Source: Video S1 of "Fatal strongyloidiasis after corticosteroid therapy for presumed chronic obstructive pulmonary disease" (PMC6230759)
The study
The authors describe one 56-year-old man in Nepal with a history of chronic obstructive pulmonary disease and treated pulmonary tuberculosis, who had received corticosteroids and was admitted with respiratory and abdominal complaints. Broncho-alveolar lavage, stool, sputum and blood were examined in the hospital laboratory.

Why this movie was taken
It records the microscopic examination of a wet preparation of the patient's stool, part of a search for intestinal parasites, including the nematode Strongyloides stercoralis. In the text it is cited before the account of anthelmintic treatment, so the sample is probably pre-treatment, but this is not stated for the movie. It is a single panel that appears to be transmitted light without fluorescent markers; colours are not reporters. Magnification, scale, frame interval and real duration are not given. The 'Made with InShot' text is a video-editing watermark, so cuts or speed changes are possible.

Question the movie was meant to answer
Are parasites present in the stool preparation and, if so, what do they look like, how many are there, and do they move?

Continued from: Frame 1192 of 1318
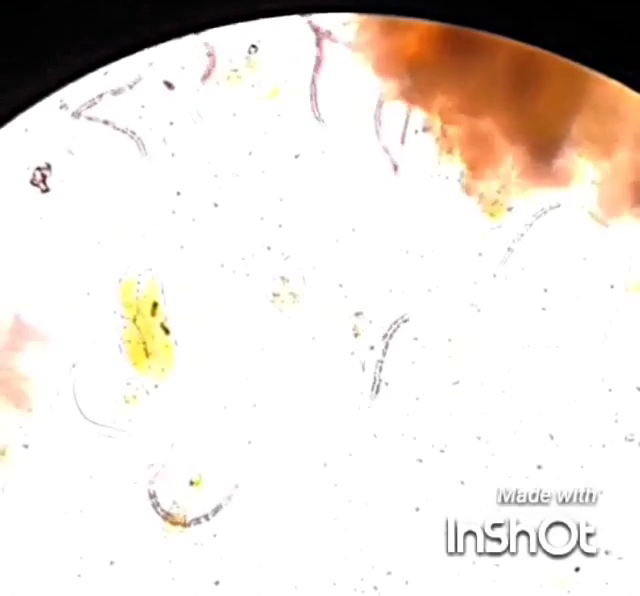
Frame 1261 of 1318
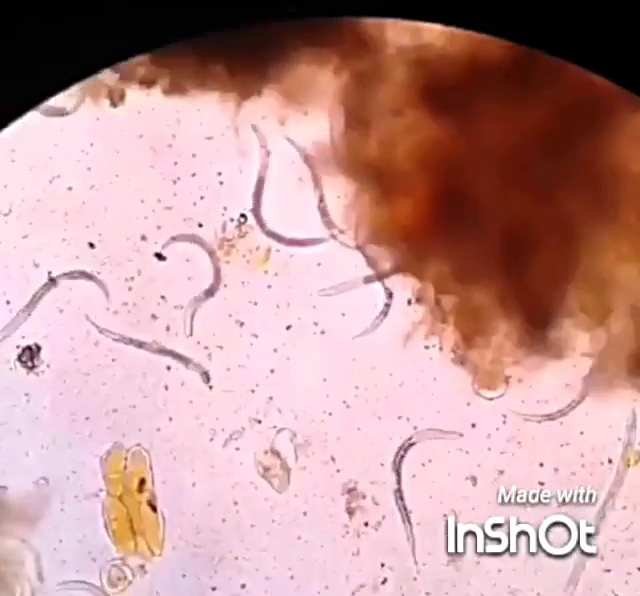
The larvae keep thrashing at full strength, and the V seen last time proves to be two worms. Once the glare cleared, they crossed, formed different bends and changed their points of contact, and one now lies arched above the other, which is nearly straight. They were meeting by chance.

The central larva flips between opposite curves about every 11 frames and keeps that pace through the interval, with no clear slowing that would suggest fatigue. Its pace lies between the fast and slow larvae timed earlier, so worms seem to differ individually. It stays beside the same reddish debris, so the alternating contractions of its two sides yield little travel. Its blunt, pale end, darker midbody and fine tail again fit a rhabditiform larva, without proving the species.

About ten worms are at least partly visible. One slides its pale end out from the stool mass across another, so the mass's edge still shelters larvae. A long, straight body beside a yellowish scrap, probably the one I lost, stays unbent throughout, which favours a fibre or a dead or resting worm.

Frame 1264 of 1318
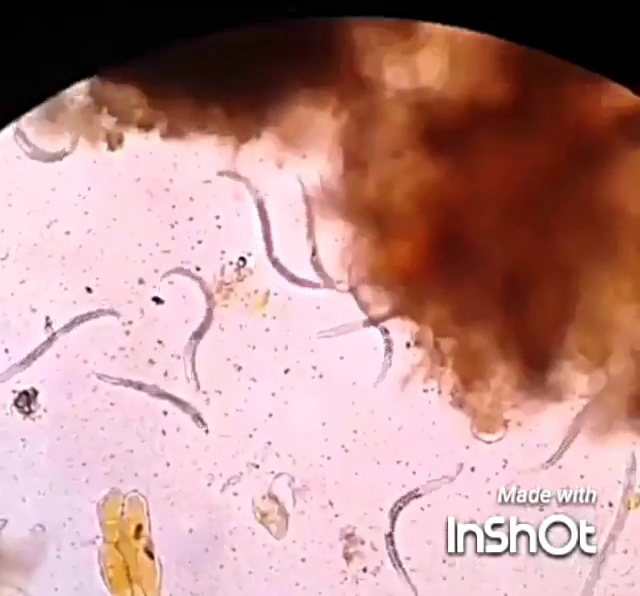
The larvae are caught partway through their bends, each at its own phase, which again points to separate muscle activity rather than a shared push. The examiner shifted the slide slightly, but flecks and food residue moved together as one rigid pattern, while the worms changed shape against it.

Beside the stool mass, the outer of two neighbouring larvae swings its free end away from the other and goes from a J to an S, while its opposite end stays at their contact point. Debris or the other worm may be bracing that end. Elsewhere, one arched larva opens to nearly straight, a nearly straight one bows, and the central larva unfolds from a hook into a shallow S. Another at the mass's margin straightens from a curve. These look like early stages of reversal, which fits three frames being about a quarter of the central larva's 11-frame swing.

The long, straight body moved only with the slide, so it still looks like a fibre or an inactive worm.

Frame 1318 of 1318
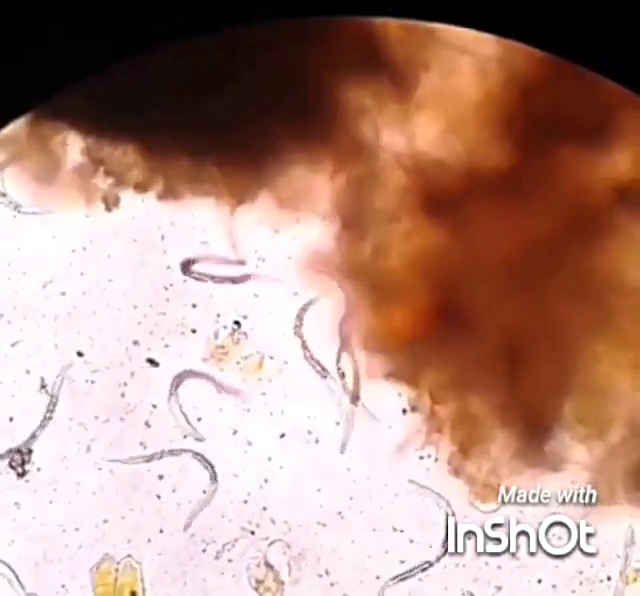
The larvae are still bending strongly as the movie ends, with no sign of exhaustion. The outer larva beside the stool mass soon pulled clear of the contact point I noted last time, so any bracing there was brief. It arched, straightened, then folded its pale end back the opposite way into a tight hairpin. Contraction has probably switched sides in that part of the body, and so sharp a fold shows how flexible the cuticle is.

After the slide settled, flecks held their places while the central and lower larvae passed through straighter shapes into new curves. Worms at the mass's margin crossed into a loop and then partly opened it, again consistent with chance contact.

About nine remain at least partly visible despite growing glare. The stool therefore contains many live, motile nematode larvae. Rhabditiform Strongyloides fits the form and setting, but a hookworm larva is not excluded without resolved mouth and genital primordium. The long, straight body is now mostly out of view and stays unidentified.

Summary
This stool carried nematode larvae whose nerves and muscles were working: they bent by shortening one side of a pressurised body, then apparently the other. Real times are unknown, so I give frame numbers. At frame 1 no larva was recognisable; between frames 16 and 46 a probable one repeatedly bent into the field and out again. From frame 241 about eight larvae shared a field, thrashing through C, S and U shapes. A knot of them was intact at frame 301 and mostly gone at 304, but the recording seems to break there, so its loosening was not filmed. Between frames 541 and 706 some worms travelled, crossed and separated. While debris kept its spacing, the worms changed shape independently, so flow or slide movement cannot explain it. By frame 868 some lay within or along solid stool. Their disappearances at frames 979 and 1165–1168 were overexposure; about nine or ten were visible at frames 1132 and 1192. Bending remained vigorous at frame 1318. In known Strongyloides biology, eggs hatch in the gut mucosa and larvae leave in stool, but this movie does not show that source.

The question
Yes, parasites are very probably present: the preparation contains many live, motile nematode larvae. They are slender and translucent, with a blunt end, darker midbody and fine tail (frames 526, 706, 1261). About eight to ten are at least partly visible in the richest fields (241, 526, 1132, 1192, 1318), but overlapping views, hidden worms and unknown preparation prevent a total or a burden estimate. Reversing bends at 526–541, 592–723 and 1186–1261 show motility, and even a body that lay straight at 922 arched by 934. One long, straight body (1123–1264) never bent and stays unidentified. The movie answers presence, general form and movement clearly, and number only partly. The form and setting fit rhabditiform Strongyloides, but the features used to name it in stool, a short buccal cavity and prominent genital primordium (PMC13461727), are not resolved, so hookworm or another nematode larva is not excluded.

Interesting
First, larvae in the same field kept different rhythms. One reversed its bend about every 8.5 frames and another about every 13 over nearly the same frames (592–723), so playback speed, or a change over time, cannot explain the difference. A third held about 11 (1186–1261) without clear slowing. Size, condition, or drag from debris and the glass could set each pace. I am confident that the rates differ, not why. Tracking measured larvae at a known frame rate and temperature, in fluids of different viscosity, would test it.

Second, larvae lay inside or along solid stool (733–739, 868, 1192, 1318), while some open fluid held fewer. They may be emerging, slowed by debris or attracted to it. I am fairly sure of the association, not its cause. Dispersing measured samples and recounting would show how many are hidden; choice tests would assess attraction.

Third, the recognisable worms are broadly similar in length and form, and I identified no adult or filariform larva. They could be one recently hatched stage, with a midbody gap possibly marking the genital primordium (706). Confidence is moderate for similarity, low for stage. Iodine staining at high power, measured lengths and species-specific PCR would test this; culture would show later development.

